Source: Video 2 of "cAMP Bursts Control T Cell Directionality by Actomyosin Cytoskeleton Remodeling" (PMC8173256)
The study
The authors use live imaging of CEM cells, a human T lymphoblastic line, to study the cytoskeleton and signalling during chemokine-stimulated migration and changes of trajectory.

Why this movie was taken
It is part of the basic description of actin in stimulated cells. One cell expresses LifeAct-mCherry, which binds F-actin and is used to show total polymerized actin. Cells were also incubated for 1 h with SiRActin, then rinsed before stimulation, so that it marks the pre-existing, stable actin and not newly polymerized actin. Hoechst labels nuclei. The cells sit on glass coated with VCAM-1 and the chemokine CXCL12. This is a single overlay panel. The colour key is not stated; most likely red is LifeAct, green SiRActin and blue Hoechst, and neighbouring cells without red are probably untransfected. Wide-field imaging at 37 °C, images every 10 s according to the methods; 31 frames, so about 5 min if none were dropped. The caption mentions a 10 µm scale bar. No clock is visible in the frames supplied.

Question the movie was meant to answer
How are total polymerized actin and stable actin each distributed in a chemokine-stimulated T cell, relative to the nucleus and to each other, over time?

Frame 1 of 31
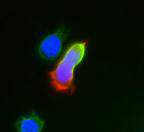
A T cell crawling on integrin ligand divides its actin labour. In migrating lymphocytes generally, chemokine signalling through CXCR4 drives Rac- and Arp2/3-dependent polymerization at the front, VCAM-1 bound by α4β1 integrin gives grip, and a RhoA- and myosin-II-contracted cortex squeezes and retracts the rear. The nucleus, the stiffest large part, must be carried along. Here LifeAct reports all F-actin, while SiRActin, loaded and rinsed out before stimulation, should mark mainly older, long-lived filaments; as a jasplakinolide derivative it may also stabilize what it binds.

The LifeAct-expressing CEM cell is already polarized. LifeAct, with little SiRActin, fills a ruffled fan at one end, fitting newly built lamellipodial actin. SiRActin concentrates in a cortical cup around the opposite end and thins along the flanks, where the two probes overlap. A small LifeAct-bearing point beyond the cup is probably a uropod tip or retraction fibre. The Hoechst-labelled nucleus is elongated and slightly waisted, reaching from the fan's base into the cup, perhaps because the cortex is squeezing it. The fan is therefore probably the front, but only movement can confirm that. The neighbours, without LifeAct, have rounder nuclei and weaker SiRActin, so the probe does not require LifeAct to label.

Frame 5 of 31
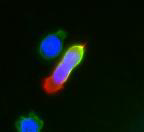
Over about 40 s the LifeAct cell gathers its front and turns slightly. The ruffled fan loses its spread on one flank, first the outlying ruffle and then the corner beside the nucleus, while the other side advances into a single rounded lobe. Probably Rac-driven polymerization is winning on that side as protrusion collapses on the other. The lobe stays rich in LifeAct with almost no SiRActin, as expected if it is built from filaments polymerized after loading, though SiRActin exclusion alone does not measure filament age.

The SiRActin cup creeps the same way, so the fan is indeed the front. The nucleus swings into line with the new axis and its waist softens. Along the flank where the ruffle was lost, both probes now trace a straighter cortex reaching the base of the lobe, perhaps guiding the turn. The rear tip hardly moves and its base brightens in both signals, suggesting a tether still stuck to VCAM-1 and under tension.

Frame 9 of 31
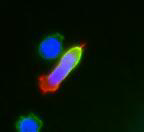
The T cell is now catching up with its own front: the rear cortex and nucleus move forward while the leading edge mostly reshapes. The smooth LifeAct-rich lobe becomes angular and notched, spreading sideways toward the flank nearest the round neighbour. Polymerization is probably being redistributed along the margin, so the cell explores a new heading without gaining much ground.

The SiRActin cup narrows and draws away from the rear tip, which stays almost in place. A longer thread with LifeAct but little SiRActin is now exposed between them, supporting the earlier idea of an adherent retraction fibre. SiRActin staying with the cup suggests that stable actin belongs to the moving cortex, where myosin II could contract it, although myosin is not labelled here.

The Hoechst-labelled nucleus reaches further into the front and its remaining waist straightens late in the interval. The bright two-probe stretch beside it dims as the flank flattens, as expected if cortical squeezing there were relaxing.

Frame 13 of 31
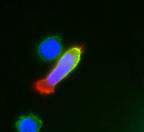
The T cell pushes its front ahead while the nucleus lags. The notched LifeAct margin first throws out a few short points, then fills in and rounds into one lobe. It advances mainly along the cell's path and keeps the lean toward the round neighbour that it had already gained. The opposite corner withdraws, uncovering the nuclear tip it had wrapped. Branched polymerization has probably become concentrated in one lobe, with loss of protrusion on the far side keeping it there. The lobe still holds almost no SiRActin, although it has been remodelled repeatedly, so stable filaments are not being carried into it.

The SiRActin cup and nucleus creep forward only a little, so the catching up seen earlier has slowed. The nucleus now tapers from a broad rear to a narrow front at the lobe's base, as if the cell were channelling it through a neck; LifeAct and SiRActin still overlap in the cortex alongside. The rear thread dims and shortens as its tip comes forward, perhaps because its adhesion is weakening or slipping, but it has not clearly let go.

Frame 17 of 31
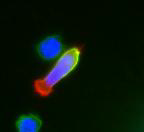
The T cell carries its front further toward the round neighbour, then starts to draw it back in. The LifeAct lobe puts out a short point and becomes angular as its neighbour-facing edge reaches its furthest extent about 20–30 s into the interval. It then ends as a more compact, rounded lobe that has gained little ground and still leans slightly to that side. Polymerization probably continues while retraction nearly balances it. SiRActin still barely enters, so stable actin remains a property of the cell body.

The nucleus inches forward, its narrow end pressing against the lobe's base, while its broader rear stays inside the cup.

The cup also advances and tapers toward the rear thread, where a small patch bright in both LifeAct and SiRActin sharpens. The cup moves further than the faint tip behind it, so the thread persists, weakening my suggestion that it was about to release. Cortex is perhaps gathering against an adhesion that still holds, which could limit advance, though tension is not measured here.

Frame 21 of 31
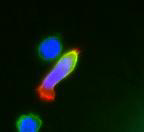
The T cell swings its front back across its axis and turns away from the round neighbour. The LifeAct lobe first spreads into a broad, flattened edge with corners on both sides; the corner away from the neighbour then extends while the opposite one withdraws, leaving a narrower lobe on the new heading. A dense LifeAct band appears along the leading margin partway through, probably concentrated Arp2/3-driven polymerization, although a folded ruffle would look similar. SiRActin remains nearly absent there, even as the front reverses its bias.

The Hoechst-labelled nucleus slides forward while its long axis barely turns, so the front can change heading without the nucleus turning with it. The flank inside the bend becomes concave, still lined by both probes, so most of the bend lies between the nuclear tip and the lobe.

The SiRActin cup moves forward and tapers. The rear tip now follows and outpaces it, its faint thread drawn into a short LifeAct-rich point, so the adhesion I thought was holding has probably yielded or slid, without a visible snap.

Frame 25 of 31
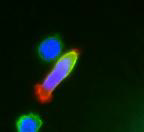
The T cell reverses its turn again: its front swings back toward its axis and the round neighbour while advancing again, after gaining almost nothing during the previous swing. The dense LifeAct band along the leading margin fades as the corner on the far side withdraws. The lobe lines up better with the cell axis, then buds a new LifeAct-rich bulge on the neighbour-facing side. The band was therefore short-lived, whether focused polymerization or a fold. Rac activity is probably shifting between competing sites along the margin, though it is not reported here.

As the far corner retracts, the concave flank straightens and a thin two-probe cortex extends along it to the lobe's base, much as in the first turn. Stable filaments may brace the retracting side, but this could also be cortex drawn straight.

The nucleus slides slightly forward while the rear tip stays almost still, so the rear's recent advance has paused. The SiRActin cup advances nearly as much, and the space behind the nucleus hardly changes, as expected if nucleus and rear cortex are moving together. SiRActin at the cup's apex dims, so the bright two-probe patch there has partly dispersed or been spread over a smoother edge.

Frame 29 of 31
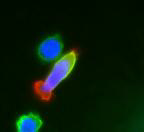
The T cell stalls at its leading edge while the nucleus moves into the front. The bulge facing the round neighbour enlarges and the LifeAct lobe flattens into a broad crescent, its foremost part drawing back slightly. LifeAct dims in the lobe's interior but persists as a rim, so filaments are probably being lost or thinned centrally while polymerization continues at the membrane; a thinner lobe or the intruding nucleus would also reduce the central signal.

The narrow tip of the Hoechst-labelled nucleus pushes into this crescent without clearly turning toward the favoured side. Its rear half broadens as it shifts forward, forming a shoulder against the neighbour-facing flank. A slightly wider SiRActin-labelled space opens behind it, so the nucleus is deforming and sliding within the cup; pulling from ahead or squeezing from behind could do this.

The SiRActin cup narrows toward a sharper point, where both probes remain concentrated, but the rear tip barely moves. Contraction drawing the cortex in behind the nucleus could explain this, as could stretching against a remaining adhesion. SiRActin still mostly stops at the lobe's base, despite another redistribution of LifeAct.

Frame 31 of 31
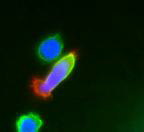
The T cell keeps turning toward the flank facing the round neighbour by extending one side of its front and withdrawing the other. The LifeAct lobe puts out a short point on the neighbour-facing side while its opposite corner draws back, leaving a thinner crescent around the nuclear tip. This fits Arp2/3-driven polymerization being favoured at one site while retraction wins at the other.

The nucleus now moves quickly for this cell, although the leading margin hardly advances. Its narrow tip fills more of the crescent and turns slightly toward the favoured side, and the shoulder further back smooths. Its rear moves forward at least as fast as the SiRActin cup, so it is not sinking back into it. The faint LifeAct-bearing tip behind the cup also comes forward, so any remaining rear attachment is slipping or weak. Both probes still concentrate at the cup's apex.

Across the movie, LifeAct-rich actin repeatedly remodels at the front, whereas SiRActin stays mainly in the rear and flank cortex around the nucleus. This supports a dynamic front and a stable rear, although SiRActin may itself help stabilize the filaments it marks.

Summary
Chemokine-stimulated T cells generally advance by polymerizing branched actin at the front while an actomyosin cortex pulls in the rear. This LifeAct-expressing CEM cell is polarized from the start (0 s) and crawls forward by roughly a third of its length in 5 min, changing heading repeatedly. About half of the front's advance comes in the first 40 s, as its LifeAct-rich lamellipodium collapses on one flank. It then leans toward the round neighbour, most strongly at 140–150 s, swings away by about 200 s and returns at 240–300 s. The front slows during the swing away and stalls after about 250 s, probably because protrusion and retraction then nearly balance.

The rear and nucleus advance more steadily and nearly match the front overall. The rear tip lags behind the SiRActin-labelled cup at first, moves most at about 160–200 s, pauses, then comes forward again at the end, so a sliding or renewed contact fits better than a fixed anchor. The nucleus straightens after the first turn, barely turns during the later swing away, and slides into the lobe by 280–300 s. Chemokine signalling, Rac, myosin and adhesion were not measured.

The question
The movie answers this clearly for where the labels lie in one cell, but only partly for stability. LifeAct marks the dynamic front and the cortex along the flanks and rear. SiRActin marks a rear cup and the flanks around the nucleus, overlaps LifeAct there, and mostly stops at the lobe's base; this pattern survives every turn. The nucleus lies between the two zones, extends into both, and reaches deepest into the front in frames 29–31. The study's Movie S3 also shows SiRActin gathered behind the nucleus in an elongated cell, but there it moves to new places as the cell rounds and reverses. The rear location is therefore not fixed, only maintained while this cell stays polarized. SiRActin can stabilize filaments, as jasplakinolide-based probes do (PMC12684325), and neither probe measures turnover. The assignment of colours to markers is also inferred.

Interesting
SiRActin brightens in both neighbours, more than doubling around the lower cell and rising by about two thirds around the round one, mostly after frame 17. The background also rises, most toward one empty corner. The LifeAct cell's cup changes little until a small rise in the last frames. It is not generally saturated, so uniform display scaling is unlikely. Residual dye could be labelling newer filaments, which would weaken the "pre-existing" reading; cortical assembly, focus or stray light could also contribute. I am confident of the change, not the cause. Unstimulated rinsed controls and raw intensities would test it.

The front can swing without the nucleus turning (frames 17–21), and the nucleus can move forward while the leading edge stalls (frames 25–31), when the space behind it widens slightly. The front therefore probably sets direction, while the nucleus is moved partly independently, by pulling or squeezing. In transmigrating T cells, myosin IIA gathers behind and around the nucleus and is needed to bring it through (PMC3777879), which makes squeezing plausible here. Confidence is moderate. Myosin inhibition or LINC-complex disruption would separate these forces.

Both probes concentrate at the rear apex, most strongly around frames 4–5 and 14–19. SiRActin there dims by frames 24–29, although the cup later becomes sharper, so its brightness does not simply follow that shape. A contractile or adhesive uropod site is possible, as is folded cortex. In Movie S4 myosin IIA largely overlaps SiRActin at the pole where it concentrates, which favours contraction without showing it here. Confidence is low. Confocal imaging of myosin II, phospho-ERM and α4β1, plus traction microscopy, would distinguish them.

